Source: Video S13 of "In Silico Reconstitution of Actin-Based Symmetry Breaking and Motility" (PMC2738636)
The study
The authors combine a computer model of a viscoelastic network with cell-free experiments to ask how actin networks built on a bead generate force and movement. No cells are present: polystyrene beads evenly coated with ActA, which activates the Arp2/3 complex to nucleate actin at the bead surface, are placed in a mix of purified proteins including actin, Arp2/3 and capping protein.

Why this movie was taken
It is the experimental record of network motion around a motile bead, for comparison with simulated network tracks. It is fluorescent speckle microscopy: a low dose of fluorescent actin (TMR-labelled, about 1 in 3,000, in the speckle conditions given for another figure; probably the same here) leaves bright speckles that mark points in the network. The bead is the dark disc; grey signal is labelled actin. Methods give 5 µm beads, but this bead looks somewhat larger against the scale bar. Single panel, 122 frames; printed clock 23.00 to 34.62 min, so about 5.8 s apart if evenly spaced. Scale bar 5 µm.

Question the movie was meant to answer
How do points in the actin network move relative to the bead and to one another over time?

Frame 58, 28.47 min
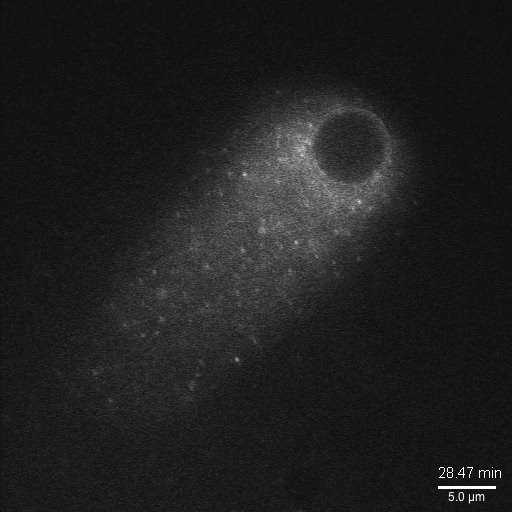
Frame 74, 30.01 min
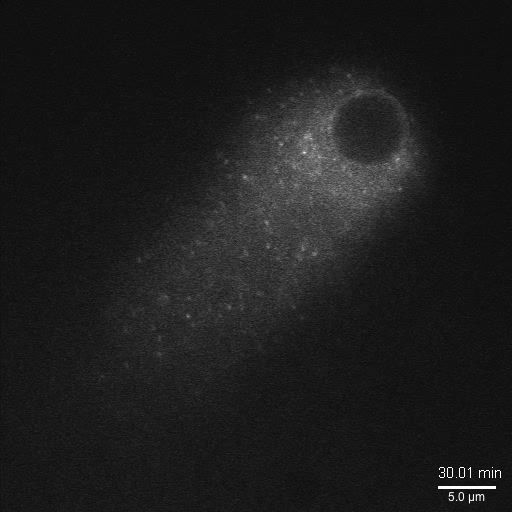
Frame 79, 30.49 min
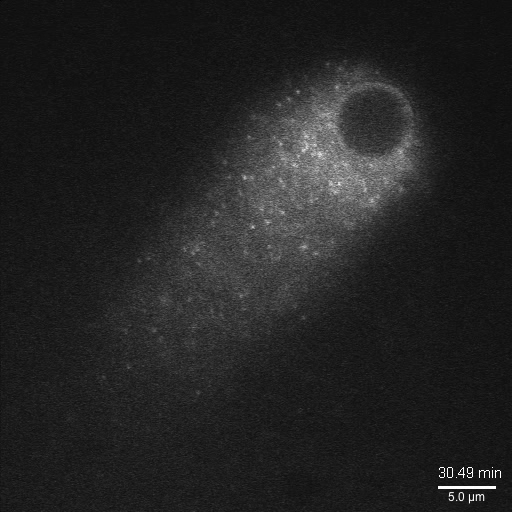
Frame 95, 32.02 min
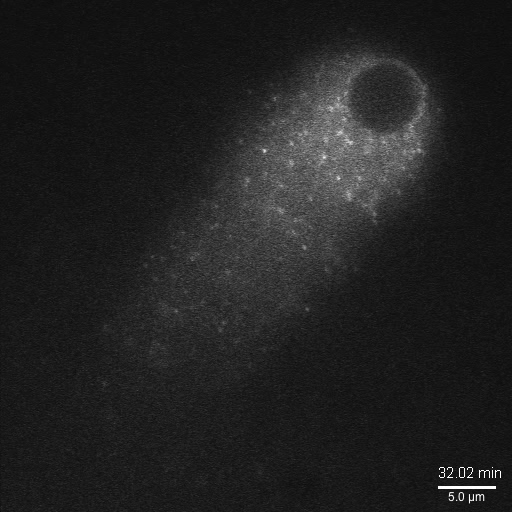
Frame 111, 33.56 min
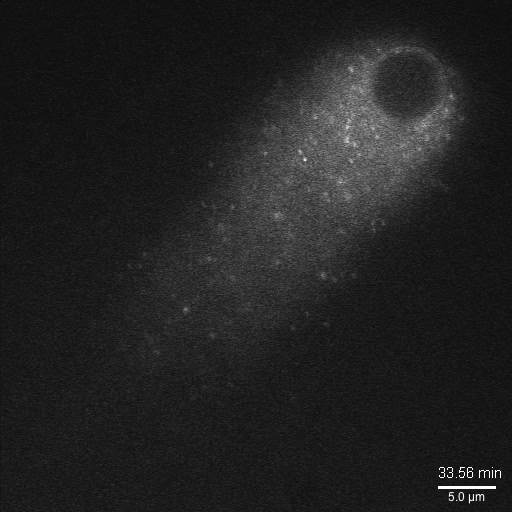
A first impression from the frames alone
A shoulder is left in one flank while the bead turns toward the other. Seen: this flank does not taper smoothly into the tail. From about frame 66-77 the young network beside the bead is wider and brighter than the tail behind it, and an abrupt step separates them. By frames 87-97 the step is a clear corner, roughly 1-2 µm by eye, and the jutting strand of speckles already noted lies on it. The corner keeps its place in the field as the bead leaves. It forms around the time (30-32 min) that the bead veers toward the opposite flank. Inference: one side may briefly have extruded more network, or a stretched flank may have torn and opened, which would push the bead toward the other side. The tail edge would then be a frozen record of steering. Coincidence, or a fold coming into focus, could also explain it. The notes treated the strand and the turn as separate events.

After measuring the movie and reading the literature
Corner on actin tail did not steer bead
In one movie of one bead, a small corner on the edge of the actin tail appears while the bead turns, but its material was made minutes earlier, the other edge has equal or larger steps, no tear opens there, and so it is probably not what steered the bead.

The first reader saw a shoulder on the tail flank away from which an ActA bead turns, and suggested that extra growth or a tear there steered the bead. First, what could not be tested: there is one bead and one corner, no z-stack, and none of the three other movies I opened was usable for the link.

The corner exists. It emerges at frames 79-83, is clear by 89-104, and stays put as the bead departs. The bead does veer left, from about 41° to 65° at 30-32 min, after a smaller swing at 28-29 min, so the corner's shape does appear during the turn. But the step is about 0.35 µm, 0.5 µm at best, not 1-2 µm, and two steps on the opposite flank are larger.

The material in it is older than the turn. All 20 back-tracks from the shoulder reach the bead surface, at a median of about 26.1 min, nearly four minutes before the main turn; only 8 of 20 from the corner itself do, but it lay 2.9 µm out by frame 60. What changes during the turn is how far this older network is carried outward. Network ahead of the corner still moves out more than network behind it, and the mirror site on the left flank does the same. That is the expansion the paper describes as network is swept into the tail.

No tear opens: separation along the tail across the corner changed by -2.5 px, while about 6 px of an imposed 8 px gap was recovered. None of ten left-right comparisons predicted heading, though the strongest (r = -0.80, p = 0.09) and the short record make this weak evidence. The right side stays brighter after the bead has swung back right. A local structure entering focus could help make the speckle string visible; global focus was steady.

A side result is better supported than the shoulder. The tail network rotates left by about 5° in the main turn, in both its young and older parts, and rotation rate tracks heading (r = 0.89 and 0.86). It does not track turn rate and is weak in rightward phases. Which drives which is untested, and sample rotation is not excluded. Tail re-orientation as a cause of turning is already modelled in PMC3486854.

Figure 5C, the panel made from this movie, is registered to the bead and shows neither corner nor turn; Figure 1 shows another bead. I judge the proposed steering record not real.

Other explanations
1. Extra extrusion on the right flank pushes the bead left (about 9%). For: the right side is brighter from about frame 56 and the corner forms during the turn. Against: the asymmetry stays highest at frames 97-121 while heading swings back to about 25°; equal outward motion at the mirror site on the left.
2. A stretched flank tears and opens (about 4%). For: the right side of the young tail advances relative to the left, the sign expected of bending. Against: no opening at the corner, with a working positive control. A +14 px value 40 px inside the flank goes the other way, but that window lies on the moving bead edge by geometry, so I discard it.
3. A structure comes into focus (about 12% as main cause). For: corner tracking correlation falls to 0.32 at frame 78 and to 0.18 just behind it at frame 84; the speckle string appears only over frames 79-90. Against: tail-wide sharpness, fitted bead radius and bead-interior/ring ratio stay flat. Local z motion is untested and needs a z-stack.
4. Stage jumps or splices: common jumps of about 1-2 px at pairs 1, 2, 13, 25, 26, 55, 62 and 108, none in frames 66-104. Rejected.

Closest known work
PMC3486854 (opened), nearest: models curved paths of actin-propelled spherical beads and proposes turning by re-orientation of the tail along the bead surface, from left-right fluctuations in filament number, with elastic effects minor for fast beads. Same: stochastic turning of a spherical bead and tail re-orientation as the cause. Different: no speckle measurement of the tail, no edge record. Left as new here: only a one-bead measurement that the tail network itself rotates while the bead turns.
PMC5608943 (opened): flat branched networks with imposed left-right density differences steer. Different: patterned nucleation, no spherical bead.
PMC2738636 (source, opened): flank expansion and rips, no steering link.
PMC3891563 and PMC3281059: search abstracts only, not opened.

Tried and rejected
Gradient-maximum edge detection was too noisy. Lag correlation of five left-right measures with heading, raw and detrended: 0 of 10 significant. The strain value 40 px inside the right flank tracked the bead edge. Link-break versus turning in simulated Video S12: bead tracker locked onto the dented shell, then failed near the start and end. Long flank tracks with forward-backward error above about 5 px were not used. My first rotation estimate, from two patch motions, mixed in expansion; it was replaced by the affine fit.

